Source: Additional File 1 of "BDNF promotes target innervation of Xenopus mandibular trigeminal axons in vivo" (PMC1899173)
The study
The authors ask whether the neurotrophin BDNF acts in the growth of mandibular trigeminal (facial sensory) axons into their target, the cement gland, in Xenopus embryos. They reduce BDNF with an antisense morpholino injected into early embryos, and look at axons, body form and behaviour.

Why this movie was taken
It is the uninjected reference in a set of behaviour movies that also includes embryos injected with a control, BDNF or NT3 morpholino. It shows many uninjected X. tropicalis embryos, stage 32 according to the caption, together in a dish. It is an ordinary colour view with no fluorescent marker or stain described. The paper describes testing embryos by touching them lightly with an object or probing with forceps; whether and when this is done in this movie is not stated. The picture fills only the upper left of the frame; the grey bar and black area are empty. About half of the 640 frames are repeats. Frame interval, playback speed and scale are not given.

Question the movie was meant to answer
Do uninjected embryos at this stage move when touched, and if so, how?

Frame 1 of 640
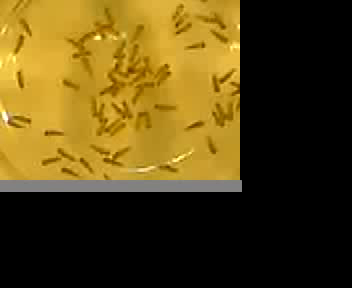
These are whole Xenopus tropicalis embryos at about tailbud stage 32, each with a young touch-to-movement circuit. In Xenopus generally, touch on the trunk is sensed by Rohon-Beard neurons in the spinal cord, and touch on the head by trigeminal neurons, whose mandibular branch also supplies the mucus-secreting cement gland under the head. These cells excite interneurons in the hindbrain and spinal cord, which drive motor neurons and the segmented trunk muscles. Early in development the result is a single flexion away from the touch; around this age, left and right muscles begin to alternate, sending a bending wave toward the tail that makes the embryo swim. Cement gland input is known to do the reverse, helping to stop swimming once a larva attaches.

The movie asks whether this circuit works when BDNF has not been reduced, giving the reference for the morphants. The embryos now look like a resting population: most are nearly straight, with no tight C-shaped bends, lying at many angles in a loose central crowd and scattered groups. Many have one darker, blunter end, probably the head. No probe is identifiable. One frame cannot prove stillness, and neither axons nor glands can be resolved, so only behaviour can report on the circuit.

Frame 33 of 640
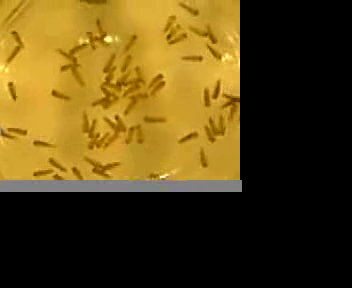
The embryos are still at rest: their touch circuits are not visibly driving the trunk muscles. Nearly the whole population shifts together with its spacing kept, and the dish's bright rim shifts too, so the dish or the view has moved and the embryos have not swum. No body shows a C-shaped bend or a travelling wave, and no embryo darts away from its neighbours, so any jolt to the dish was not enough to set off visible swimming.

A few embryos turn slightly while staying straight. One in the small group near the right edge swings gradually from oblique to steeper, and a lone embryo at the left tilts a little. Such slow turning without flexion does not look like muscle work. In Xenopus generally, multiciliated skin cells beat at this age and can make embryos glide or rotate, so cilia probably contribute, but water stirred by the shift could do the same. No probe is identifiable, so touch responsiveness remains untested here.

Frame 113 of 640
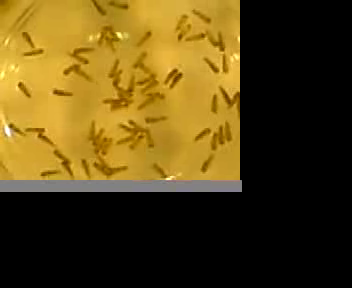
The embryos are gliding and pivoting slowly without swimming, most likely driven by the skin's multiciliated cells rather than by trunk muscle. Much of the common displacement again belongs to the view, but relative to neighbours some embryos slide toward their darker, blunter, presumed head ends. The lone embryo left of the central crowd and the near-horizontal one below it slip one way, while one near the left rim with the opposite heading slips the other. Others pivot gradually by tens of degrees in either sense, staying straight. A shared current or dish rotation would not easily give such head-aligned, opposing movements, which strengthens the ciliary reading over stirred water, though local eddies remain possible.

In Xenopus generally, epidermal cilia drive fluid tailward, pushing the embryo headward without any neural command. Several embryos come into contact with neighbours, yet none visibly flexes or darts off. These gentle contacts may be below sensory threshold. With no probe identifiable, the touch reflex remains untested.

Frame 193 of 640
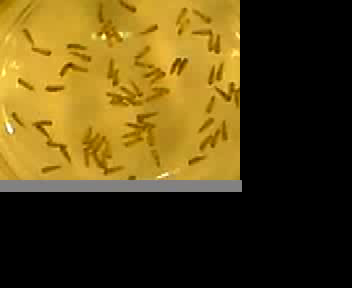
The embryos keep gliding and pivoting steadily, as expected if epidermal cilia supply continuous thrust while the trunk muscles stay silent. The dish shifts little now, so more of the motion is the embryos' own. Two dark, side-by-side embryos to the right of the crowd slide together toward their presumed heads, and the lone embryo to the crowd's left keeps moving headward. Near the right side, one member of a V-shaped pair swings through roughly 50 degrees until it lies almost parallel to its partner. The turn is gradual and the body stays straight, unlike a muscle-driven flexion.

Neighbours near the left rim turn in opposite senses, which argues against rotation of the whole dish. The clumps also rearrange, one spreading into a looser row of bodies, probably because gliding embryos push against and slip past one another.

The sharp angles seem to be touching pairs, not bent embryos. Contact still evokes no visible flexion or swimming, and no probe is identifiable, so the touch reflex remains untested.

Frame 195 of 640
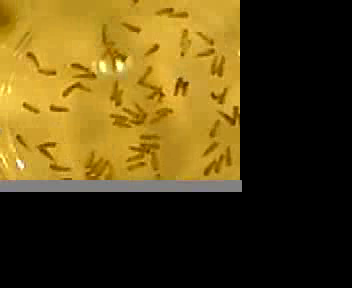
At least one embryo now appears to flex, the first sign in this movie of trunk muscle overriding slow ciliary drift. In the side-by-side pair near the right side, the left member was straight two frames ago and is now folded into a short hook against its partner, which stays straight. Cilia cannot fold a body, and the change is far faster than the earlier pivots, so one-sided contraction of the segmented muscles is the likely cause. In Xenopus generally, touch-activated Rohon-Beard neurons excite crossing interneurons, and motor neurons then contract the opposite flank.

The trigger is unclear. The whole population shifts abruptly together, so the dish or view moved, and a jolt, contact with the neighbour or spontaneous firing could each be responsible. No probe is identifiable near this embryo. The nearby dark pair and a crowded group look more angular, but blocky compression makes bending there uncertain. Most embryos remain straight, so there is no population-wide startle, and one bend does not show swimming.

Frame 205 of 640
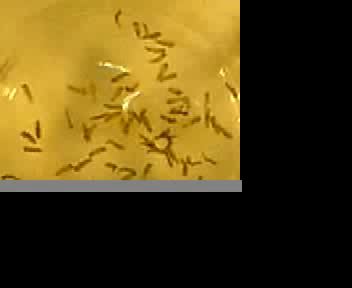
Trunk muscle now contracts across much of the population almost at once. Within one step of the jolt, embryos throughout the dish fold into hooks, C-shapes and tight coils, and in the next step more are bent. Among outlines separate enough to score, about a third are bent, against roughly 7% before the jolt. Embryos lying alone toward the left and right rims curl as clearly as those in the crowd, while others beside them stay straight. Flow can carry or spin an embryo but would not readily fold it in open water, so near-synchronous one-sided contraction fits best. This is the behaviour expected if skin sensory neurons excite motor neurons on the opposite side.

The small paired bright spots are lamp reflections present from the start. Larger glints now flash among the embryos and shift from view to view, so the water surface is rippling, but no instrument can be made out. Because bodies bend in many places together, a jolt or moving water suits the response better than touching embryos one by one, although unseen touches remain possible. The embryos also scatter and regroup far faster than they glided by cilia, probably carried by flow, and individual swimming cannot be followed here.

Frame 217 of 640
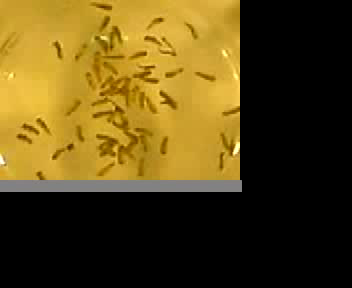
Brief trunk-muscle contractions continue while the crowd is being stirred, then partly subside as the disturbance weakens. While long glints from the rippled water surface still cross the crowd, embryos are swept into an arc and then regroup. This coordinated movement is better explained by water flow than by swimming.

As the glints shrink, several embryos form hooks or tight arches: one in open water to the right of the crowd, one within its lower part, and others at its left side. The isolated arch matters most, because no neighbour overlaps its bent end. These shapes are transient, and most separable embryos are nearly straight by the end, although two above and right of the crowd remain gently curved. One-sided muscle contraction followed by relaxation fits this, with touch, collisions or moving water probably exciting skin sensory neurons.

One embryo at the lower right looks briefly S-shaped, as a swimming wave would make it, but a single blocky view cannot show the bend travelling. The small group at the left stays mostly straight while rearranging, so the response is not uniform. No instrument is visible, and contact-by-contact reflexes remain unresolved.

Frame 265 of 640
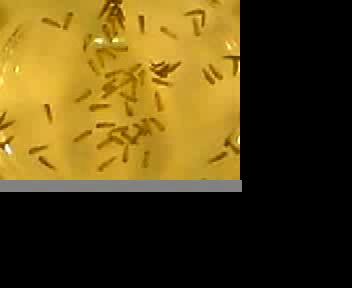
As the stirring stops, several embryos swim on singly under their own trunk muscle and then halt, while most of the population lies straight and only drifts. Their paths can be followed from view to view. Early on, one embryo leaves the crowd's right side, arches one way and then the other in open water, and comes to rest beside a neighbour at the right rim. Another, at the lower left, bends into a hook, a U and later an arch as it moves to the left rim. A star-like outline right of the crowd is one swimmer passing across a neighbour.

Later bouts are isolated against a calm background. A hooked embryo comes from the left rim, briefly lies beside a straight one and settles at the lower left. On the right, an embryo leaves the rim, passes a side-by-side pair that barely moves, and joins two embryos at the upper right nearly four body lengths away.

Flow would not carry one body past still neighbours, and cilia are far slower, so this is swimming. Bends to opposite sides in successive views fit alternating left-right contraction, although the views are too widely spaced to show the wave running tailward. The bouts may be after-effects of the disturbance or spontaneous; no touch is visible.

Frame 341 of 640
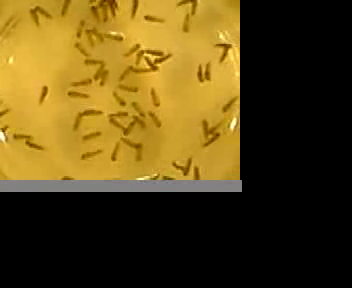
Most embryos have returned to ciliary drift, while single animals still make muscle-powered swimming bouts. One embryo works its way down through the crowd, often curved, emerges below it, coils briefly beside the embryos there, then crosses open water and stops beside a pair near the lower rim. It ends about five body lengths from where it first stood out in the central group. As it passes, an embryo from the lower crowd ends up with the pair below, making a lasting trio; it may have been pushed or have moved itself. Another embryo leaves the upper crowd in an arch, crosses open water at the upper left and joins a V-shaped pair. Neighbours barely rearrange during either passage, which rules against stirring, but no bend can be followed travelling tailward.

Both swimmers stop among neighbours. In older Xenopus hatchlings, head or cement gland contact activates trigeminal afferents that inhibit swimming (PMC5669369); here the bouts could equally have run down by themselves.

Elsewhere, the lone embryo at the left and the side-by-side pair at the right pivot gradually while straight, as cilia would drive them. The apparent arch in the lower crowd is two embryos drifting into contact, not one flexing. No probe is identifiable, so the trigger for these bouts remains unknown.

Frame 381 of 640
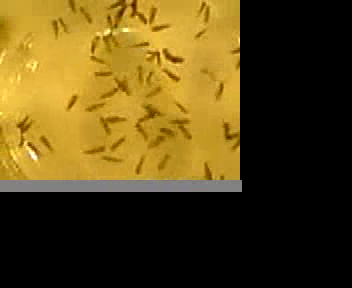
The embryos first settle into their quietest spell since the disturbance, then are abruptly disturbed again and some flex at once. For most of the interval neighbours keep their places, and only small, straight-bodied movements occur, such as the L-shaped pair left of the lower crowd opening toward a right angle. Trunk motor circuits are therefore mostly silent while cilia probably keep moving the bodies. The swimming bouts have run down and have not become continuous.

In the last few views, the whole population and the dish's reflections jump, so the dish or view moved and the water was probably rippled. As this happens, an embryo in open water near the lower left folds into a U, and one where the side-by-side pair had lain at the right curls into a C. With no neighbour overlapping them, these are probably one-sided muscle contractions, and straight bodies lie nearby by the end, as brief contractions would allow.

Many embryos have also turned relative to neighbours, too fast for cilia; the top-left V has become a near-parallel pair, while the lone embryo at the left keeps its heading. Flow could turn straight bodies this way. Muscle is therefore responding again, soon after a disturbance, but no probe or touch is identifiable.

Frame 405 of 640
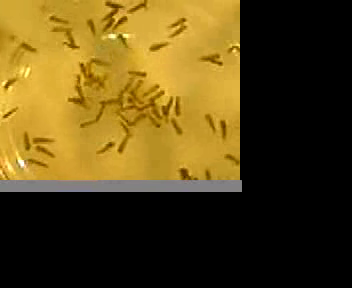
Water flow and trunk muscle now act together: most embryos are swept about with straight bodies, while others briefly flex. Early on, an embryo in open water beside the lone embryo left of the crowd folds into a tight hook, and by the next view both are straight again. A J-shaped body then appears at the right of the lower crowd and is soon gone. About a quarter of the outlines separate enough to score are bent, well above the quiet level. Flow would not readily fold and release a body, so brief one-sided contraction is likely, though overlapping embryos could mimic some of these shapes.

Midway, extra glints, one arc-shaped, flash over the lower crowd and vanish, as a disturbed water surface would produce. The embryos there then pack into a dense cluster, while the group at the top keeps much the same arrangement. The disturbance is therefore partly local, and the gathering is better explained by transport than by coordinated swimming. The long bend at the cluster's lower left resolves into embryos touching end to end. Skin sensory neurons may be triggering the flexions, but no contact is visible and no travelling wave can be followed.

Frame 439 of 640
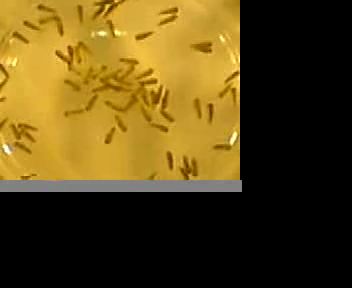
Several embryos now swim under their own trunk muscle, and the activity soon dies away: the motor circuit produces propulsion and not just a single flexion. Two embryos leave the cluster at the crowd's left, one behind the other, and cross open water to the left rim. Another passes from near that cluster to the upper left and stops in line with straight neighbours. One leaves the crowd's right side and reaches the right rim about three body lengths away. Others curl or kink below the crowd, and one leaves its lower right to settle with the group at the lower rim. Meanwhile the side-by-side pair at the right and the group at the top barely rearrange, so these selective paths are swimming and not stirring.

The swimmers change from straight to wavy or curved and back between successive views. This fits the alternating left-right contraction known in Xenopus swimming, although the views are too widely spaced to follow a bend tailward.

Later, separable embryos are mostly straight and hold their places, so the motor bouts have run down. Several end beside the rim or neighbours, so contact might help stop them. The swimming follows the disturbance, but what starts each bout is not visible.

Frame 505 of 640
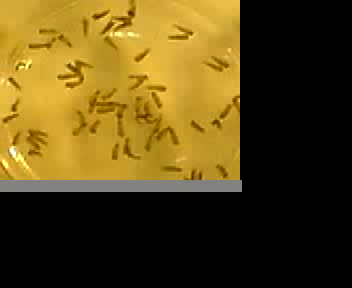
The embryos first return to rest, with cilia as the main mover, and are then abruptly disturbed again. For most of the interval neighbours keep their places while straight bodies pivot slowly: the nearly parallel pair at the upper right opens into a V, and two touching embryos at the crowd's lower right close from an open angle to nearly a right angle. Cilia probably drive this, with the trunk motor circuits mostly silent. The embryos gathered at the right rim stay there without new bouts, so the earlier swimming was episodic.

By the last view, the crowd has split and moved away from the centre, and the left group has regrouped. The paired embryos at the upper right and right turn together yet stay paired, which suits water flow carrying passive bodies better than coordinated swimming. A hook in the left group and a kinked body near the right rim may be muscle flexions, but touching embryos could look the same. No probe or contact is identifiable, so the trigger remains unknown.

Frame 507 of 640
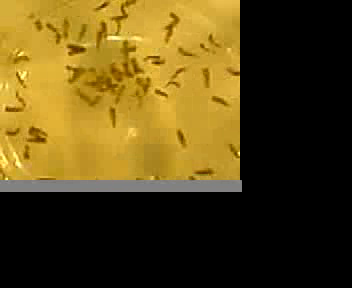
Water flow is probably sweeping most embryos along while trunk muscle bends some of them. In this very short step the lower part of the dish largely empties, bodies pack into a dense central mass, and the embryos to its right are dispersed, with the side-by-side pair there no longer recognisable. This is far too fast for cilia, and such collective gathering suits transport by stirred water better than coordinated swimming. The small group at the lower left stays roughly in place, so the disturbance is uneven.

Isolated embryos give the better evidence for muscle: to the right of the mass, one is arched in open water and others nearby look slender and gently curved, where overlap with neighbours is less likely to mimic bending. One-sided contraction, perhaps triggered through skin sensory neurons by moving water or collisions, would explain this. The V-shape at the mass's lower left could be two touching embryos, and blocky compression hides individual paths, so neither a swimming wave nor a touch response is established.

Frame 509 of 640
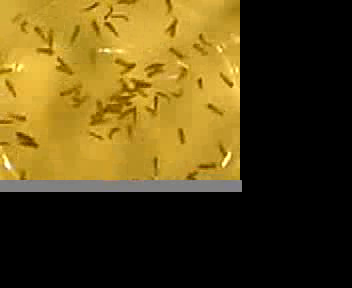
Stirred water is probably still carrying most embryos, while trunk muscle bends a few of them. The central mass is drawn out within this very short step into a slanting band, leaving clear water on its upper left. Embryos above and left of it shift together with mostly straight bodies, whereas those at the lower right barely move. Such uneven, sheared displacement suits a local current better than coordinated swimming or a simple shift of the view.

The better candidates for muscle contraction are an embryo just below the band, bent into a hook, and another in open water to its right, curved into a shallow C. The arched embryo noted earlier is no longer recognisable as such; it may have straightened, as a brief one-sided contraction would allow, but its identity is lost among its neighbours.

Moving water or collisions could be exciting skin sensory neurons, yet nearby embryos stay straight. No probe contact or travelling bend is visible, so neither a touch reflex nor swimming is established here.

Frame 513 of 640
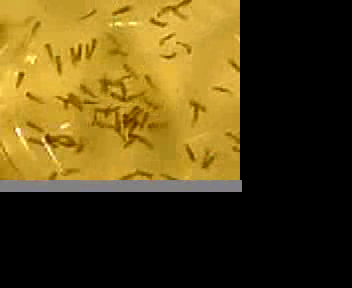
Moving water is probably still carrying the embryos while trunk muscle flexes several of them, and a shift of the dish itself now looks a likely source of that flow. The bright rim streaks move inward at the lower left while those at the right disappear, and the slanting band of bodies breaks up within two steps into a broader, tangled crowd. Cilia could not do this so fast.

The clearest muscle candidates lie in open water at the upper right: by the end one embryo forms a shallow U and a neighbour is hooked at one end, with little overlap to mimic bending. One-sided contraction, perhaps excited through skin sensory neurons by flow or collision, fits best. A row of nearly parallel embryos at the upper left stays straight, so the response again varies between individuals. Box-like outlines in the crowd are probably overlapping bodies. No probe contact or travelling bend can be identified, so touch-evoked swimming remains unproven.

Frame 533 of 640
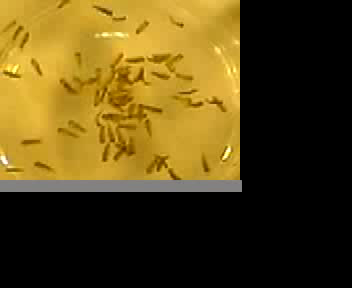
Trunk muscle keeps producing flexions while the stirring becomes more local and then weakens, until single swimmers stand out. At first the crowd is swept through a ring-like arrangement and across the dish, mostly as transport by flow. A slender glint crosses it early and vanishes, probably a ripple on the water surface.

Curled bodies appear below the crowd, then a short hook to its right, and later a shallow arch in open water there. Each shape is soon gone, as expected if one-sided contractions relax quickly. About a quarter of the outlines separate enough to score are bent across the disturbance that spans this interval.

In the second half, a parallel pair and a horizontal embryo left of the crowd nearly hold their places, turning only slightly, while the crowd breaks up into a column and scattered bodies. The arched embryo at the right moves on past straighter neighbours toward the right rim, its outline changing on the way, and other kinked bodies cross the lower right. Because their neighbours barely move, these late displacements are better explained by swimming than by a current, although no bend can be followed toward a tail. The blurred knots left in the column could be moving embryos or simple overlap. Touch, collision or flow could excite the skin sensory neurons, but no contact can be tied to a flexion.

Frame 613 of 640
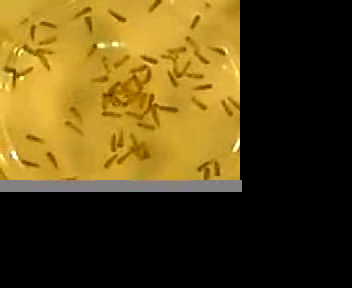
The embryos shift back from stirred transport to ciliary drift, while muscle-driven swimming continues in single animals. Soon after the disturbance, several curved or wavy embryos cross the open water left of the glints and gather near the left rim. Another swims from beside the parallel pair left of the lower crowd to the same group, about three body lengths away. From then on most neighbours keep their places, pivoting or sliding gradually as cilia would move them: one straight embryo just right of the crowd swings from oblique to steep.

Against this calm, one embryo can be followed through a long bout. It leaves the crowd's lower edge, passes between the parallel pair below, crosses to the pair on their left, curls round beside it, then turns back and re-enters the crowd, leaving faint ripples. Another leaves the crowd's top and goes out of view, and a third leaves its upper left, arches beside the group at the upper left and settles there. Neighbours barely move, so flow cannot explain these paths; no travelling bend is resolved.

The lasting curve at the crowd's upper right is probably touching embryos, not sustained contraction. No touch can be linked to these bouts. Spontaneous firing is possible, since Xenopus tadpoles are known to start swimming without a stimulus (PMC5669369).

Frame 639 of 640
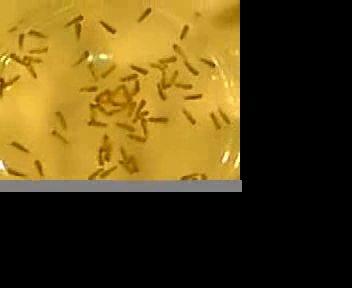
The embryos end the movie mostly at rest, with one last short swimming bout fuelled by trunk muscle. Early on, a straight body emerges from the crowd's lower edge just above the parallel pair, in line with its right member; by the next view it has closed on the pair to form a trio, which then holds. The dark knot that formed at the crowd's left edge where the returning swimmer went in clears at the same time, so the same embryo has probably passed through and out. Its identity inside the crowd is inferred and no travelling bend is resolved, but neighbours barely move, which argues against flow. Contact with the pair may have helped stop it, or the bout simply ran down.

Elsewhere straight bodies only pivot or slide slightly, as cilia would move them, and the late common displacement is the view or dish moving. By the close, muscle is again silent in nearly every embryo that can be separated, and no bout in this interval can be tied to a touch.

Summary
Stage 32 embryos move by two systems. Cilia on the skin probably supply slow, continuous thrust without neural command; X. tropicalis tailbud embryos are known to glide forward by cilia even when anaesthetised (PMC9988884). Faster movement needs trunk muscle, which in Xenopus is driven through spinal cord and hindbrain circuits when skin sensory neurons are touched.

At first (frames 1-193) straight embryos glide, mostly toward their thicker, presumed head ends, and pivot. At frames 195-197 the dish or water is disturbed, and within one step embryos across the dish fold into hooks and C-shapes: about a third of separable outlines are bent, against 7% before. As stirring stops, single embryos swim several body lengths past nearly still neighbours and halt (217-341). Quiet follows. A second disturbance (377-405) brings more flexions, then clear swimming by several embryos (405-427). Quiet drift returns until a third disturbance (505-533), after which single bouts continue to about frame 619. Muscle activity is thus episodic, strongest during and just after each disturbance, and returns each time to rest.

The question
Uninjected embryos do move, and the movie shows how. The first response is a brief C-shaped flexion, near-synchronous in many embryos; some then swim, with bodies curving to opposite sides in successive views, for about three to five body lengths. The views are too widely spaced to show a head-to-tail wave.

The movie does not isolate touch as the trigger. All three episodes of widespread flexion begin with visible disturbance, but no instrument can be identified, and the flashing glints are probably ripples. Moving water, a jolt, collisions or unseen touches could be the stimulus. Flow carries many bodies but is an unlikely cause of the bending: in the paper's BDNF morphant movie, stirred episodes left only about 6-16% of outlines bent, against 24-30% here. That supports a muscle response that is weak in the morphants, although one movie of each cannot say which part of the circuit fails.

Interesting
In quiet spells, 28 of 29 trackable embryos that moved went toward the presumed head, by about 0.3 body length in the typical track. I am confident that this is ciliary gliding, because shared currents would not follow each body's axis. Disabling ciliary beating in still water should stop it here too.

Bouts continue in a few embryos after most have settled (217-341, 533-619), one making a long out-and-back path. These are self-propelled, but their cause is uncertain: individuals may differ in excitability, or some may fire spontaneously, as older tadpoles do. Film isolated, precisely staged embryos at high speed, with and without calibrated touch to trunk or head.

Many bouts end beside neighbours or the rim (217-341, 405-427, 613-619). Contact may recruit the trigeminal stopping pathway known in older hatchlings (PMC5669369), but bouts may simply run down, and crowding makes such endings likely by chance. Compare bout length in open water and against a barrier, with the cement gland removed or GABA-A receptors blocked.

